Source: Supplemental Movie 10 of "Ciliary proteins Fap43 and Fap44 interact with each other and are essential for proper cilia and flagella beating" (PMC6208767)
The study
The authors disrupt genes for ciliary proteins (FAP43, FAP44) and for the two dynein heavy chains of the two-headed inner dynein arm I1 (DYH6, DYH7) in the ciliate Tetrahymena thermophila, and compare cell swimming and ciliary beating.

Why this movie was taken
It belongs to the set of low-magnification recordings of freely swimming cells. The cells are most likely DYH7coDel cells (part of DYH7 deleted from the macronucleus) that were then transformed with a PCR fragment of about 3 kb covering the deleted sequence, as a control for the specificity of gene targeting. Single greyscale panel, no fluorescent marker described; the many small bright objects are presumably whole cells. Individual cilia are not resolved. 120 frames; no clock or scale bar is visible. The paper measures swimming paths over 3.2 s, but the frame interval of this file is not stated.

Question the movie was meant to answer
How do these cells swim, in speed and path, for comparison with wild-type and mutant cells?

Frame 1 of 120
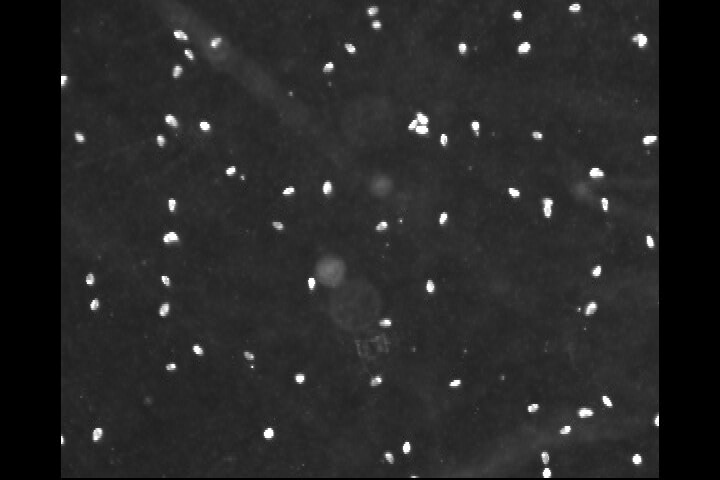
Each bright oval is probably a whole Tetrahymena cell, bright because its body scatters light against a dark background. A normal cell carries hundreds of cilia in lengthwise rows; their coordinated beating drives it forward, usually along a helical path as it rotates. Inside each cilium, dynein arms slide neighbouring microtubule doublets: outer arms supply much of the power and beat frequency, while inner arms shape the bend. In work on several ciliates and algae, the two-headed arm I1 helps set the waveform, and cells lacking it swim more slowly. DYH7 encodes one of its two heavy chains, and the FAP43/FAP44 complex tethers the I1 motor heads.

These cells most likely had part of DYH7 deleted from the many-copy macronucleus, then received a fragment covering the gap. If that fragment restored enough gene copies, I1 should reassemble and swimming should recover, tying the defect to DYH7. Motility is thus the readout for cilia too small to see here.

At this moment, dozens of cells are spread through the medium, mostly single and pointing in varied directions, with a few touching or overlapping, including a cluster of about three. Some pairs could be dividing cells or chance neighbours. One frame cannot show speed, or even which cells are swimming.

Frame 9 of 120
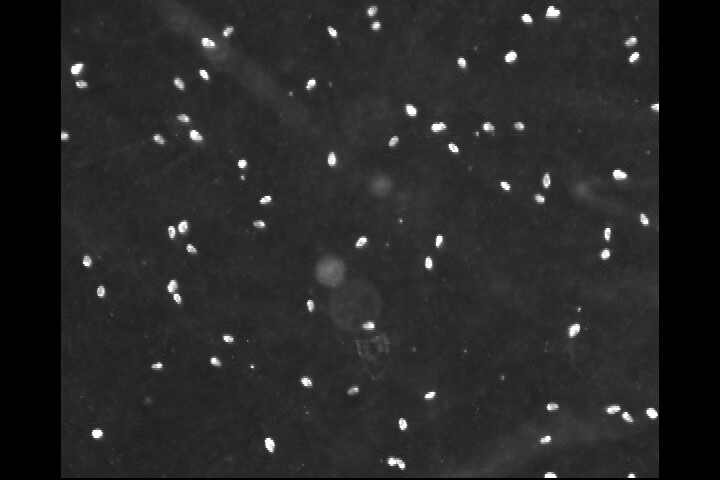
Most of these cells are swimming under their own power. Over eight frames a typical cell advances about one and a half body lengths, and the fastest a little over two, roughly along their long axes and in different directions, which bulk flow of the medium could not produce. Their paths are steady and gently curved, with no clear backing up in the cells I could follow. This suggests the cilia are sustaining forward-directed beating; in ciliates, reversal usually follows calcium entry into the cilia.

The cluster of three has separated, each cell leaving in its own direction, and an overlapping pair to its right has also parted. These were therefore chance encounters rather than dividing cells.

Speed varies among cells: a close pair near the top edge and a single cell at lower left scarcely shift. They could be stuck, turning in place, swimming vertically or poorly motile. Widespread swimming fits restored I1, but does not prove it, since cells without I1 also swim, only more slowly. Without a frame interval, absolute speed remains unknown.

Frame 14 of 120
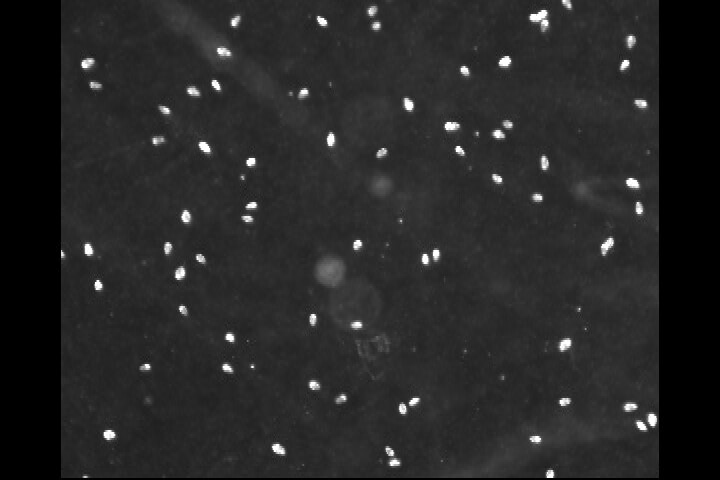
Most cells keep swimming steadily, advancing about one body length over these five frames in nearly even steps and mostly along their long axes. Neighbouring cells hold different headings, so each is driven by its own cilia.

Two cells break the pattern. Lower left of centre, an isolated cell that had been swimming toward the upper left stops within about three frames, rounds up and starts to slip back along its track. With no neighbour touching it, this looks like the start of an avoiding reaction, in which calcium entry reverses the ciliary beat, although tipping end-on would also shorten its outline. Near the centre, two cells meet almost head-on and come alongside each other; one holds its pace while the other slows almost to a halt.

A pair near the right side converges until the two cells touch or overlap, perhaps at different depths. The lower-left cell that barely moved now advances almost a body length, so it is not stuck. The pair at the top edge stays put. Another cell near the upper right hardly travels but changes orientation, so it is probably turning or swimming partly vertically.

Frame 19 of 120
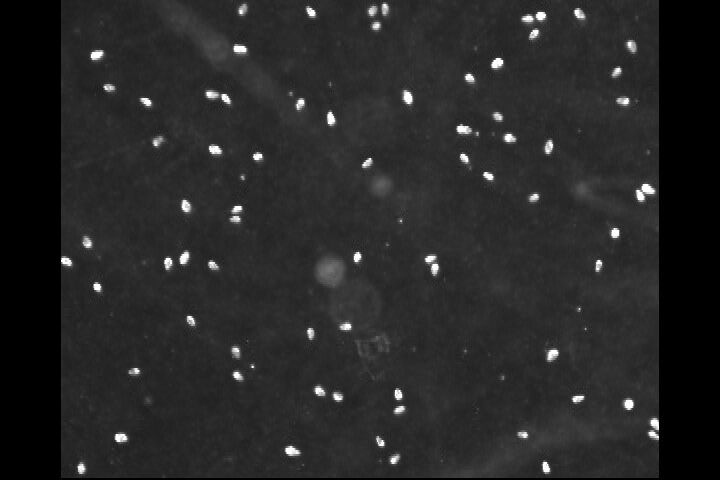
Most cells keep beating forward, but several now stop and turn. The isolated cell that stalled lower left of centre swims back down, nearly opposite to its old heading. Near the centre, the cell that slowed beside its neighbour rounds up and swings its axis from upright to nearly horizontal, while the neighbour swims on undisturbed. Left of the lower centre another cell stops and begins to turn, and at lower right a fast swimmer halts, becomes rounder and slips back slightly. In Paramecium an avoiding reaction is a stop, a short backward swim, a turn of the body in three dimensions and a new forward run, and it also occurs spontaneously [PMC10206458]. These turns fit that, although tipping in depth alone could look similar.

Brief contacts need not cause it: the overlapping pair near the right side parts, one cell up and one down, and in the lower centre two cells meet, overlap and separate without backing up.

One cell in the upper centre covers about one and a half body lengths in steady steps. The top-edge pair holds its place as a third cell enters beside it, and the upper-left cell changes outline without travelling.

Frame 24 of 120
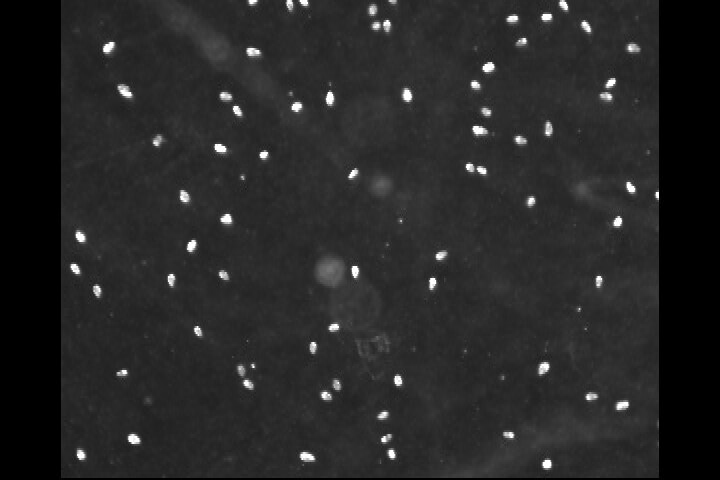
The cells mostly keep up steady forward beating, and two pairs are now meeting nearly head-on, a better test of avoidance than grazing passes. At upper left, two cells swim toward each other and join into one elongated outline, while two at right of centre close to almost touching. Neither pair has backed up yet. A hard frontal contact should trigger reversal if calcium channels open, whereas cells at different depths should simply slide past.

At left, a side-by-side pair merges into one outline, probably stacking in depth, and the pair near the right edge separates, each cell keeping its heading.

The rounded cell near the lower right lengthens again but moves off leftward, opposite to the way it had been swimming, so it has turned back rather than merely paused. The cell near the centre that pivoted beside its neighbour now swims off toward the upper right on its new axis. At the top edge, the third cell swims down past the stationary pair without being held, so any attachment is probably local to those two. The non-travelling cell at upper left also stays put, while the upper-centre swimmer again covers about one and a half body lengths.

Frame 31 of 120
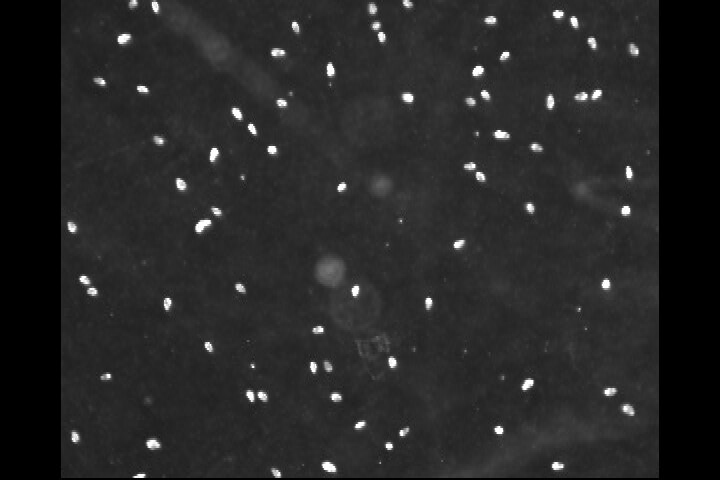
Both near-head-on meetings ended quickly, and their outcomes differ. The upper-left cells separate within about three frames and keep moving apart without slowing, so they simply passed. Right of centre, the two outlines merge and part; one cell carries on along its course, while the other advances less than a body length in the whole interval, about half its usual pace. That slowing could be a weak avoiding response, although identities are lost during the overlap.

Two cells stop with no neighbour in contact. At right, just below mid-height, a cell swimming down halts, rounds up and starts back upward; at lower right another, swimming left, halts and starts to slip back. Contact is therefore not needed for such turns, which may be spontaneous or caused by something unseen.

The side-by-side pair that merged at left separates again, as expected if those cells were only stacked, and one joins the outline of an oncoming cell. Nearby, a cell swings its long axis from roughly horizontal to nearly vertical while travelling less than a body length.

The top-edge pair and the upper-left cell still do not travel, while the upper-centre swimmer covers about two body lengths in seven frames.

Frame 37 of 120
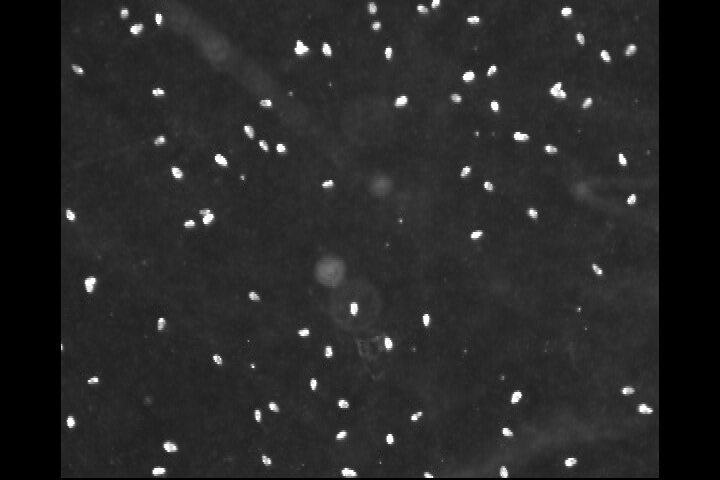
Most cells keep beating forward, but the two isolated cells that halted have now turned back. The one at right swims up and left for about one and a half body lengths, almost opposite to its earlier course. The one at lower right first slips back while still short and rounded, then lengthens and heads right. Stopping, shortening and leaving on a new heading is what an avoiding reaction should look like from above: a brief beat reversal, then a turn of the body through depth.

In the lower centre, two side-by-side cells leave in opposite directions, each along its own long axis. The crowded group at left also loosens; one cell swims off to the left while two still overlap. Right of centre, the slower member of the near-head-on pair advances only about half a body length while its axis swings from horizontal to steeply tilted, so it too is turning after contact, while its partner swims away.

New encounters form at upper left, upper right and the left edge, with the outlines still merged. The top-edge pair and upper-left cell still do not travel, although a third cell swims away from that pair, so poor motility or attachment remains the likelier explanation.

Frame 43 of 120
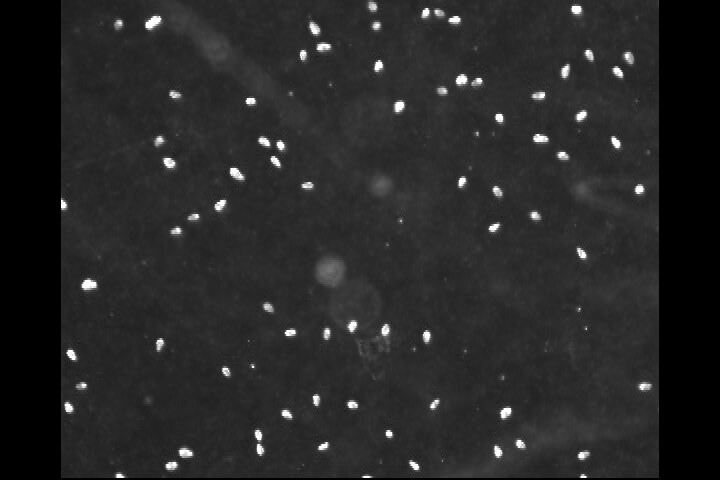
Contact leaves most cells' forward beating undisturbed. At upper right, the two merged cells part smoothly, one swimming up and the other left, each along its long axis and without backing up. The last overlapping pair in the left-hand crowd pulls apart. These merged outlines were therefore passing cells, not dividing cells or mating pairs.

At upper left the outcome differs. A cell that came down from the top edge crosses another heading right; the second swims on, and a third passes upward beside them, but the first stops about a body length further on and its outline shortens. Coming just after contact, this may be an avoiding reaction beginning.

The left-edge encounter also differs: the joined outline stays in place for all six frames and changes from upright to broad. Two cells may be held together and turning, though one rotating over a stationary neighbour would look similar.

At lower left, two cells approach end to end until they nearly touch, a fresh test of avoidance whose outcome is not yet visible. The top-edge pair and upper-left cell still do not travel, which again favours attachment or impaired motility.

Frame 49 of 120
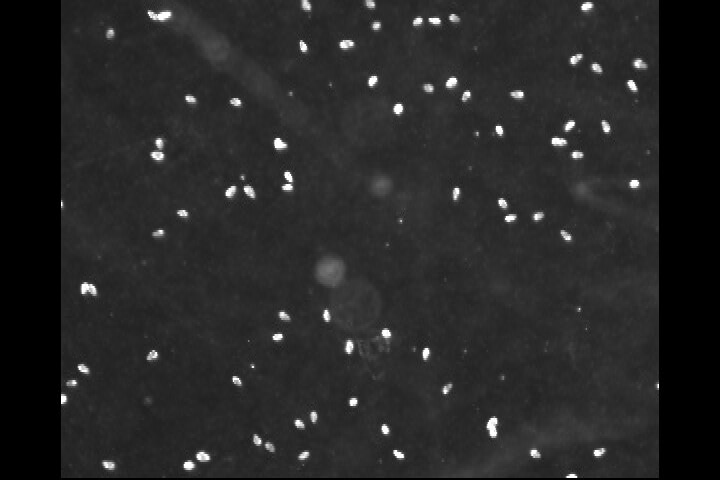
Most cells keep beating forward, and one crossing shows it clearly: at the top edge two cells swim toward each other, overlap for about two frames, then emerge on the far sides with their headings unchanged. They probably passed at slightly different depths.

Elsewhere cells turn back. The upper-left cell that stalled after a crossing now swims back up, nearly opposite to its former heading, and lower right of centre an isolated cell stops and swings its axis from upright to horizontal while slipping slightly back. Both fit the stop-and-turn of an avoiding reaction, one after contact and one without it.

The near-end-to-end pair at lower left stays merged for about four frames, then separates side by side and tilted, with little net travel; contact may have made the cells turn, or they may be rolling around each other.

The left-edge doublet still holds its place and now forms an inverted V, joined at one end. This favours two connected cells over one turning above another. Conjugation is possible, but adhesion or failed separation after division could look similar.

At lower right, two cells converge from opposite directions and have just merged. The top-edge pair still scarcely travels.

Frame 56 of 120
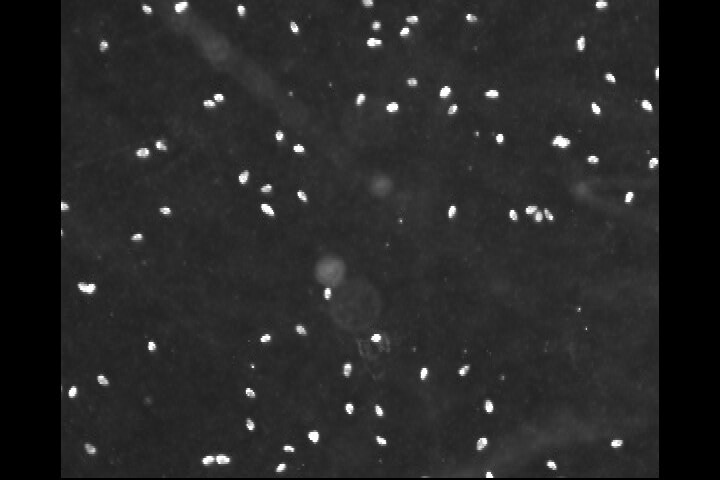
Some cells that do not travel still turn, so at least part of their motility machinery probably works. In the row of four at right, the third cell keeps its place for seven frames while its long axis swings from nearly horizontal to upright. Beating cilia may be rotating a tethered cell, though swimming partly vertically, or a nudge from fluid moved by neighbours, could look similar. Its neighbours keep swimming forward in small, even steps and close on it from both sides. Above them, another swimmer overlaps a nearly stationary cell, with the outcome still open.

At lower left, a cell that had been swimming down stops with nobody touching it, swings its axis to horizontal and heads back up. The upper-left cell that turned after its crossing continues upward for about one and a half body lengths, so its turn was a lasting change of course.

The lower-right pair stays merged for about two frames, then parts in opposite directions, as passing cells would, although identities are lost in the overlap. The left-edge doublet remains joined and opens from an inverted V into a broad, shallow U, favouring two connected cells rolling together; this does not separate mating from incomplete division.

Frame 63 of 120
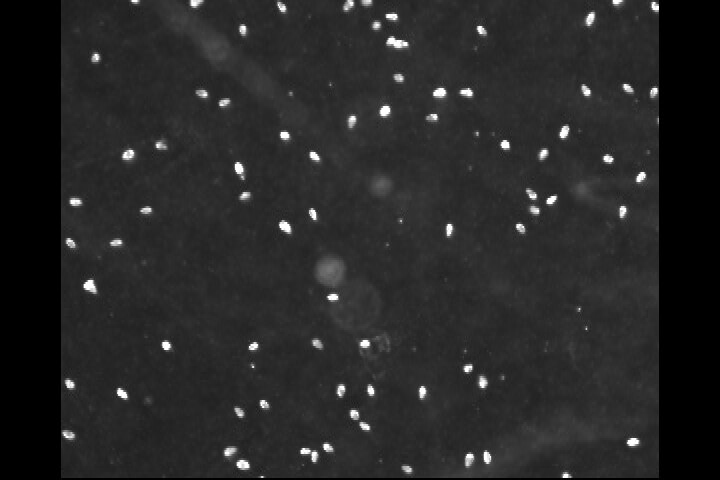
Most cells keep beating forward, but this interval gives the clearest view of a swimmer backing up. Right of the lower centre, an isolated cell swimming toward the upper right stops within a frame or two, then slides backward by almost half a body length over four frames while its long axis still points along the old heading, and only afterwards pivots. Sliding tail-first without first turning is what a transient reversal of the ciliary beat would produce. Just below the field's centre, another cell swimming upward stops, slips back slightly and pivots from upright to horizontal, the same sequence in a weaker form.

In the right-hand group, three cells merge for a few frames, then separate. The most likely tracks have the two outer cells crossing, one toward the upper left and the other toward the right, while the cell that had been turning in place stays put and tilts again. The fourth cell heads downward and away.

Above them, the overlapping pair parts in opposite directions, and the nearly stationary cell now appears to turn and advance, unless the two swapped identities during the overlap. The left-edge doublet stays joined and becomes more compact, consistent with continued rolling.

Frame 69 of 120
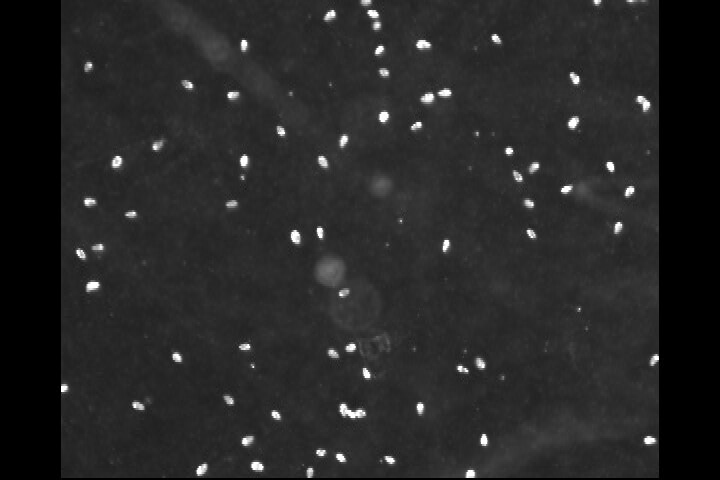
The cells keep beating forward, and their behaviour after close contact supports passing rather than avoidance. In the right-hand group, the cells headed left and right hold those courses, now clear of one another, fitting the crossing I inferred. The cell that had been turning in place creeps upward by less than a body length, so a fixed tether now looks less likely than slow or steep swimming.

New contacts form below. In the lower centre, two cells overlap and swing into a horizontal line while a third swims down to join them; cells may be sliding past one another or turning after touching, so reversal stays open. At the right edge, two converging cells meet in a V, probably by chance.

Near the top, an overlapping pair separates in opposite directions, but two nearby cells still hold their places as another swims past. The left-edge doublet stays joined and broadens again, as expected if it keeps rolling, and the upper-left cell tilts without travelling. Impaired or restrained motility thus remains limited to a few cells.

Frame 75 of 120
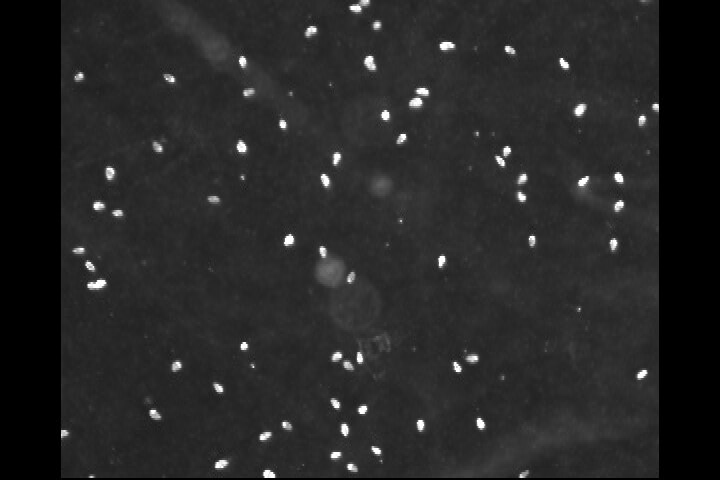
The cells keep beating forward, and last interval's contacts end without clear backing up. The lower-centre trio comes apart within about three frames, one cell heading toward the upper left and another down, while the cells in the V at the right edge part on separate courses. Just above the trio, two cells appear to cross and a third swims up beside them. Passing still fits better than a calcium-triggered reversal, although identities blur during overlap.

A clearer sign of unequal speed comes above and right of centre. Two cells share a leftward heading, and the rear one covers about one and a half body lengths while the front one covers about one, so it draws alongside. With both lying lengthwise, steep swimming is a weaker explanation; differences in ciliary beat are likelier, from whatever cause.

In the right-hand group, a nearly stationary round cell lengthens, as if tilting back from end-on. The upper-left cell swings its axis again without travelling, and the left-edge doublet stays joined.

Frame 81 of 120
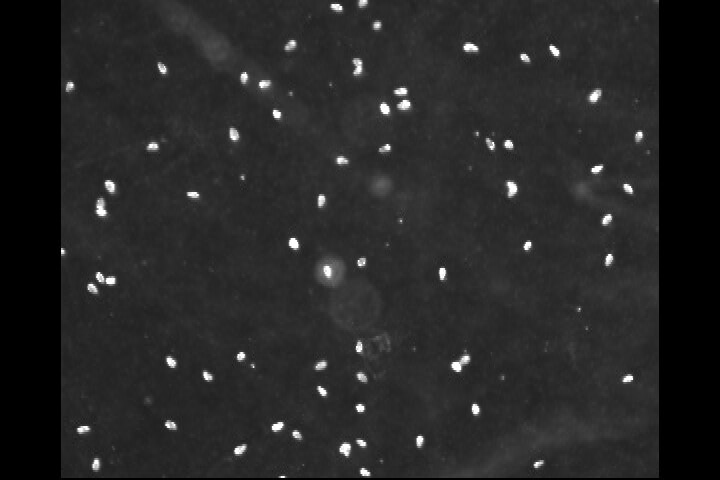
Most cells keep beating forward, and the biggest surprise is that the left-edge doublet comes apart. Its two cells spread gradually from touching to more than a body length apart between centres, as a third cell moves into the space between them. Stable mating or incomplete division therefore now looks less likely than a loose, temporary attachment or slow rolling contact, though a late separation cannot be excluded.

Above and right of centre, the faster of the two leftward swimmers completes its overtaking. It covers about one and a half body lengths while its neighbour covers about one, so the speed difference persists while they swim side by side. That supports a real difference in ciliary propulsion between cells, though not its molecular cause.

Stop-and-turn events continue. Upper left of the centre, a cell swimming down halts and swings its axis toward horizontal, slipping back a little. In the lower centre three crowded cells leave in three directions, and the one swimming up halts once it is clear of the others and starts to slip back.

In the right-hand group, two cells converge end to end, merge and remain overlapped; whether they pass or turn is still open.

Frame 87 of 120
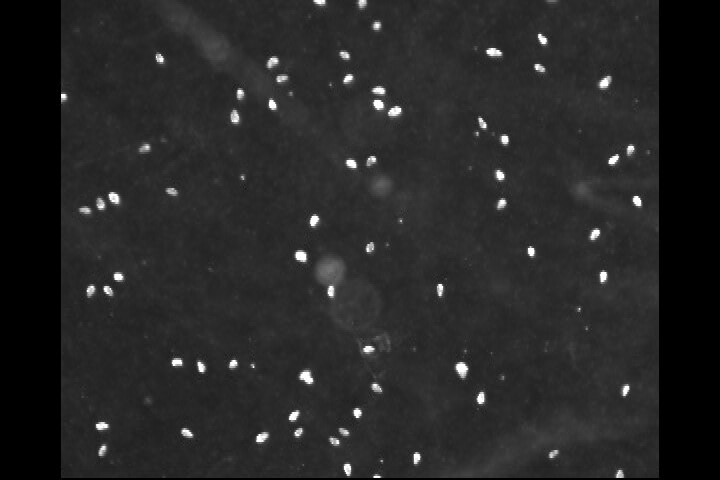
Most cells keep swimming forward, and the right-hand overlapping pair separates almost at once into one cell heading up and one down, each along its long axis. An overlapping pair at top centre also parts promptly. That fits passing, but a rebound is possible because identities are lost during overlap.

The former left-edge doublet spreads further, to about two body lengths, as the third cell passes between its members and exits downward. One member hardly travels while the other swims away, strengthening the case for temporary contact.

In the lower centre, the upward swimmer that had just halted pivots from upright to horizontal and moves off to the right. A stop, a slight backward slip, a pivot and a new heading make up a complete avoiding-type turn, with no cell touching it.

Above centre, the overtaking cell now draws ahead. It covers about one and a half body lengths, its neighbour less than one and a third nearby cell about half, so thrust or path steepness varies even among neighbours. Just below centre, another cell rounds briefly and lengthens again without losing pace, probably as it rolls or tilts through depth. New contacts at lower left of centre and lower right remain unresolved.

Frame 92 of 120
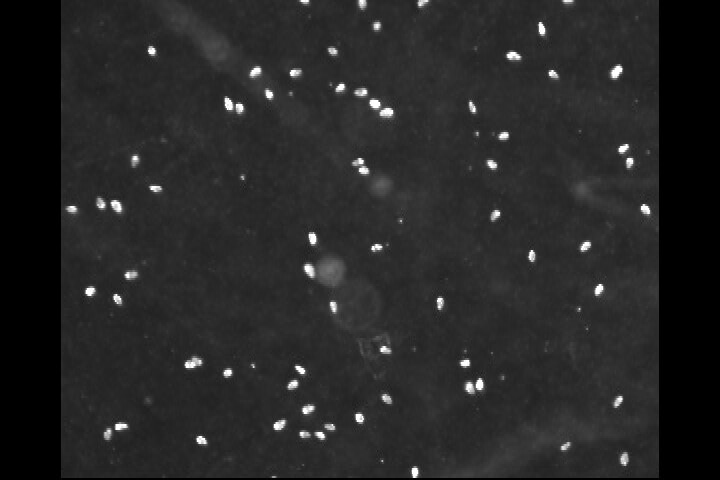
Most cells keep swimming forward, and this interval gives the clearest evidence yet that close encounters can be simple passing. At upper left, two cells approach from opposite directions and slide side by side without merging, one moving down and one up. At right, two neighbours likewise exchange places, one heading up and one down. Because each cell stays separate, these are not rebounds: near contact alone did not visibly reverse the beat, although no hard frontal bump occurred.

A cell at upper left that had turned in place for most of the movie now swims away, covering just over a body length down and to the left. Its cilia could evidently drive it all along, so attachment or steep swimming explains its long stay better than paralysis.

Both unresolved contacts below also come apart, with no sustained backing up. At lower right, one cell moves down beside another, while the cell above scarcely travels. Above centre, the leading cell covers over a body length as two neighbours cover less. Just below centre, a cell swings from nearly upright to horizontal while advancing about half a length. The top-edge pair stays put, as does the left-edge former doublet's slow member, which still changes orientation.

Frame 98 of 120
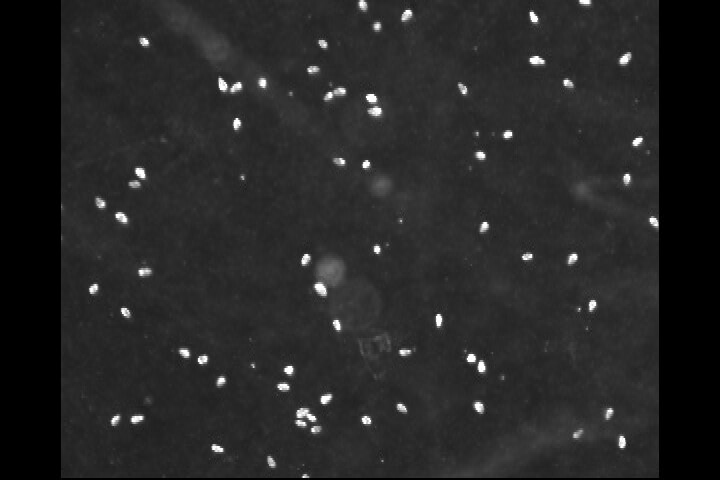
The cells keep up steady forward beating, and the lower-right contact resolves as passing. One cell moves down and its neighbour up, each staying separate and covering about one and a half body lengths. The upward cell then draws alongside the nearly stationary cell above it.

In the lower centre, four cells crowd together. Two overlap for a few frames, while one arrives from each side. They are arriving from different directions and remain individually recognisable, so a chance crossing of paths is more likely than mating or division; whether any turns away is still open.

Above centre, the faster leftward swimmer covers about one and a half body lengths and catches a cell ahead, while the two behind cover less than one. That persistence again favours unequal propulsion.

Just below centre, a cell shortens from a horizontal oval to a small round outline without travelling, probably tipping end-on. Right of centre, another swings from upright to horizontal nearly in place, so its cilia probably still produce torque without much progress. The top-edge pair remains stationary.

